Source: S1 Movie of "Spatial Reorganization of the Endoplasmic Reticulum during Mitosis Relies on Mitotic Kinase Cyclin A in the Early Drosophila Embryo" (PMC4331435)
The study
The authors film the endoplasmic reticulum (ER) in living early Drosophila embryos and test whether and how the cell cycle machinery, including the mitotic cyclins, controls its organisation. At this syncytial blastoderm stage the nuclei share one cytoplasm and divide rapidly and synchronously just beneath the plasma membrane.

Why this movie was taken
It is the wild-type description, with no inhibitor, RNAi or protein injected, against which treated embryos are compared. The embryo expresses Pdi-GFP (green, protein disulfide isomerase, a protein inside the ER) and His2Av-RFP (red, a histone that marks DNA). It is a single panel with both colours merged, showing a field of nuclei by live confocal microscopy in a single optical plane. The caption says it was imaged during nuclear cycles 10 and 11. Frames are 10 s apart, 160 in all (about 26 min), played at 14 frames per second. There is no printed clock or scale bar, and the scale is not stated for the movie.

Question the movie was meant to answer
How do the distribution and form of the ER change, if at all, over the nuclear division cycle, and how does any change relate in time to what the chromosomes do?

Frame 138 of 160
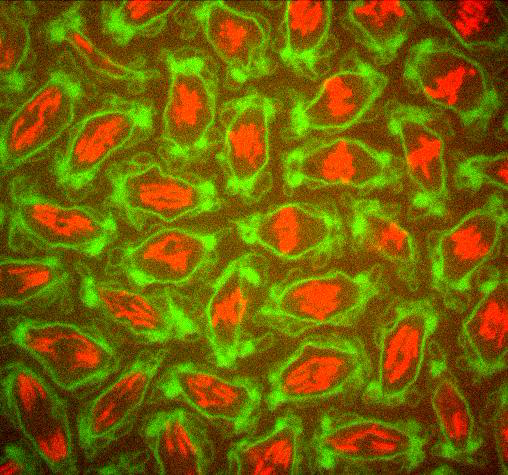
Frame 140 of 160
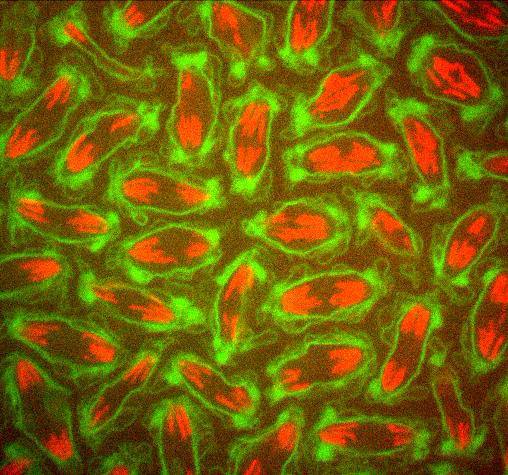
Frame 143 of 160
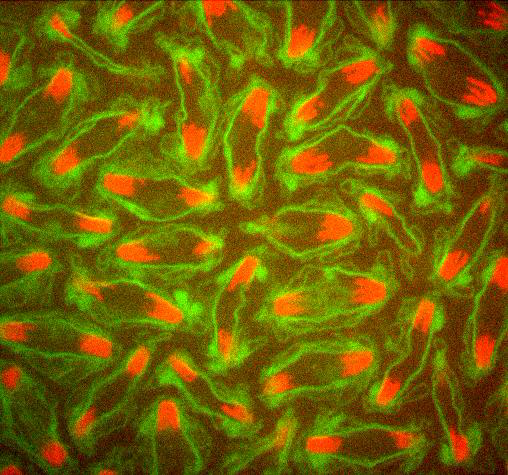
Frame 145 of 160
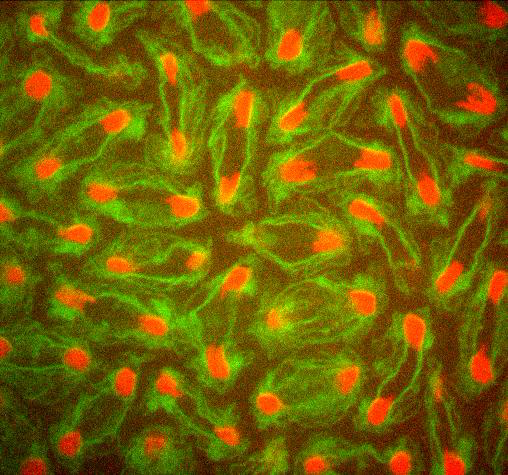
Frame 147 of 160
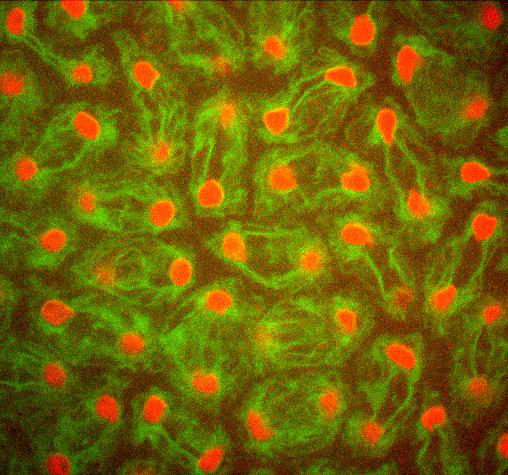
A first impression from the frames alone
Polar ER is released more synchronously than chromatids separate. Seen: anaphase crosses the field over about 40-50 s, with upper-right nuclei last, but polar Pdi patches soften with a spread of only about 10-15 s, so late spindles lose polar ER sooner after splitting. The earlier measurement found poor spindle-by-spindle matching. Inference: release follows a shared cytoplasmic change, such as a Cdk1 or phosphatase threshold, rather than each spindle's own chromatid separation. Two events read from one exit wave would be expected to share its timing unless their thresholds or local inputs differ.

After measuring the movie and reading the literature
Simultaneous ER release at poles not shown
Chromosome separation sweeps across this fly embryo, but whether membrane gathered at the spindle poles lets go everywhere at once cannot be settled from this movie, because the answer changes with how brightness is measured and with which of the two divisions is used.

What is missing comes first. Deciding whether ER release is a field-wide event needs depth-corrected stacks, more embryos and a reporter of Cdk1 or cyclin B. None exists here, and no other movie shows an unperturbed anaphase (0 of 4 opened). The first mitosis also speaks against the simplest alternative, a constant lag behind each anaphase.

In this embryo, neighbouring nuclei divide in a wave. The chromosome half of the finding is right: in 24 of 24 tracked spindles of the second mitosis, sisters separate over 51 s, earliest lower left and latest upper right.

The ER half is unresolved. Polar half-loss is spread over 26-29 s, not 10-15 s. But that spread is about what measurement noise alone would give: the two poles of one spindle, which share an anaphase, do not agree (rho about -0.1 to -0.05, 16 spindles). The earlier poor spindle-by-spindle match therefore carries no biological meaning.

The trend depends on the measure. Raw brightness looks independent of anaphase, even reversed. After removing local ER background, 3 of 6 alignment measures in the second mitosis exclude a common clock. A top-hat measure prefers the lag model in 17 of 21 spindles, but two other corrected measures give only 12 of 21, near chance. Tiles and high-pass quadrants show a sweep matching anaphase. Against a tight lag, half-loss slopes exclude 1 in 4 of 5 corrected measures. In the first mitosis slopes are near zero or negative, 5 of 6 exclude 1, and lag wins in 5-9 of 14, although tiles still sweep. During release the field shifts several pixels per frame and daughters leave the single plane.

The paper plots no such timing; its wild-type trace is one nucleus. Its S3 Fig does help: in two knock-downs with stretched waves, nuclei already in diffuse ER lie beside later spindles with organised ER, bright at the poles in CycB3. So ER is not released everywhere together there, though those embryos are perturbed. In APC/C arrest, ER beside the poles fades without anaphase, so polar brightness is an imperfect marker.

The nearest opened paper, PMC3813724, shows metaphase, anaphase and later nuclear movement sharing one wavefront. ER release following it loosely would be ordinary.

Verdict: a known anaphase wave is confirmed. Synchronous release is not shown and rests mainly on raw brightness. Partial compression remains possible (0.3). The shared Cdk1 or phosphatase cause is untested.

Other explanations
1. Partial compression: release starts with the local wave but late spindles finish sooner, from a shared exit signal or flow. For: corrected second-mitosis slope falls from 0.70 at 20% loss to 0.43 at 50%, and most half-loss CIs exclude 1. Against: CIs overlap; flow and focus change begin in the same window; the first-mitosis slope is near 0 or negative even for early loss. Probability 0.3.
2. Common clock: release set field-wide by a Cdk1 or phosphatase threshold. For: raw measure in both mitoses; first-mitosis half-loss slopes fit simulations with b=0. Against: 3 of 6 second-mitosis alignments exclude 0, and tiles sweep in both mitoses. The raw second-mitosis slope is below 0, which a clock does not predict. S3 Fig B and C show ER state differing across one field. No reporter exists in this movie. Probability 0.15.
3. Release triggered by each spindle's own chromatid separation: not separable from a local wave here; included in the 0.55.

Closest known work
Nearest opened: PMC3813724 (passages). Syncytial metaphase and anaphase onsets form wavefronts of equal speed, and nuclear displacements follow with the same pattern. Same: anaphase wave with trailing displacement. Differs: no ER. Left as new: only the ER-to-anaphase lag, which this movie does not resolve.
PMC6706241 (opened, passages): B-type cyclins continue to be degraded in anaphase and control exit in Drosophila S2 and human cells; no ER timing.
PMC9671068 (opened, passages): ER at syncytial spindles and UbcH10 arrest; no field-wide release timing in the passages read.
PMC10690056 (opened, passages): timing of ER accumulation, not release.
PMC4331435 (source, opened).
Deneke 2016 and Vergassola 2018 on Cdk1 waves were seen only as references and not opened.

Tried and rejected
Raw brightest-150-pixel half-loss alone: apparent synchrony whose slope changes sign after background subtraction. Tertile template shift: second mitosis 1.6 frames (0.4-3.2) minus median, against 2.15 for anaphase; raw and top-hat unstable; first mitosis 0.8 (-0.4 to 1.9) against 2.21, so against a full lag. Simulation with real residuals: second mitosis minus median, clock -0.46 to 0.44 and lag 0.44 to 1.40, observed 0.43, on the border; top-hat observed 0.31, just below the lag range of 0.32-1.24; first mitosis minus median observed -0.17, outside lag (0.32-1.87) and inside clock. Spindles 13 and 26 excluded for mistracked or out-of-plane sisters. First alignment run failed numerically and was redone; one script error was redone.

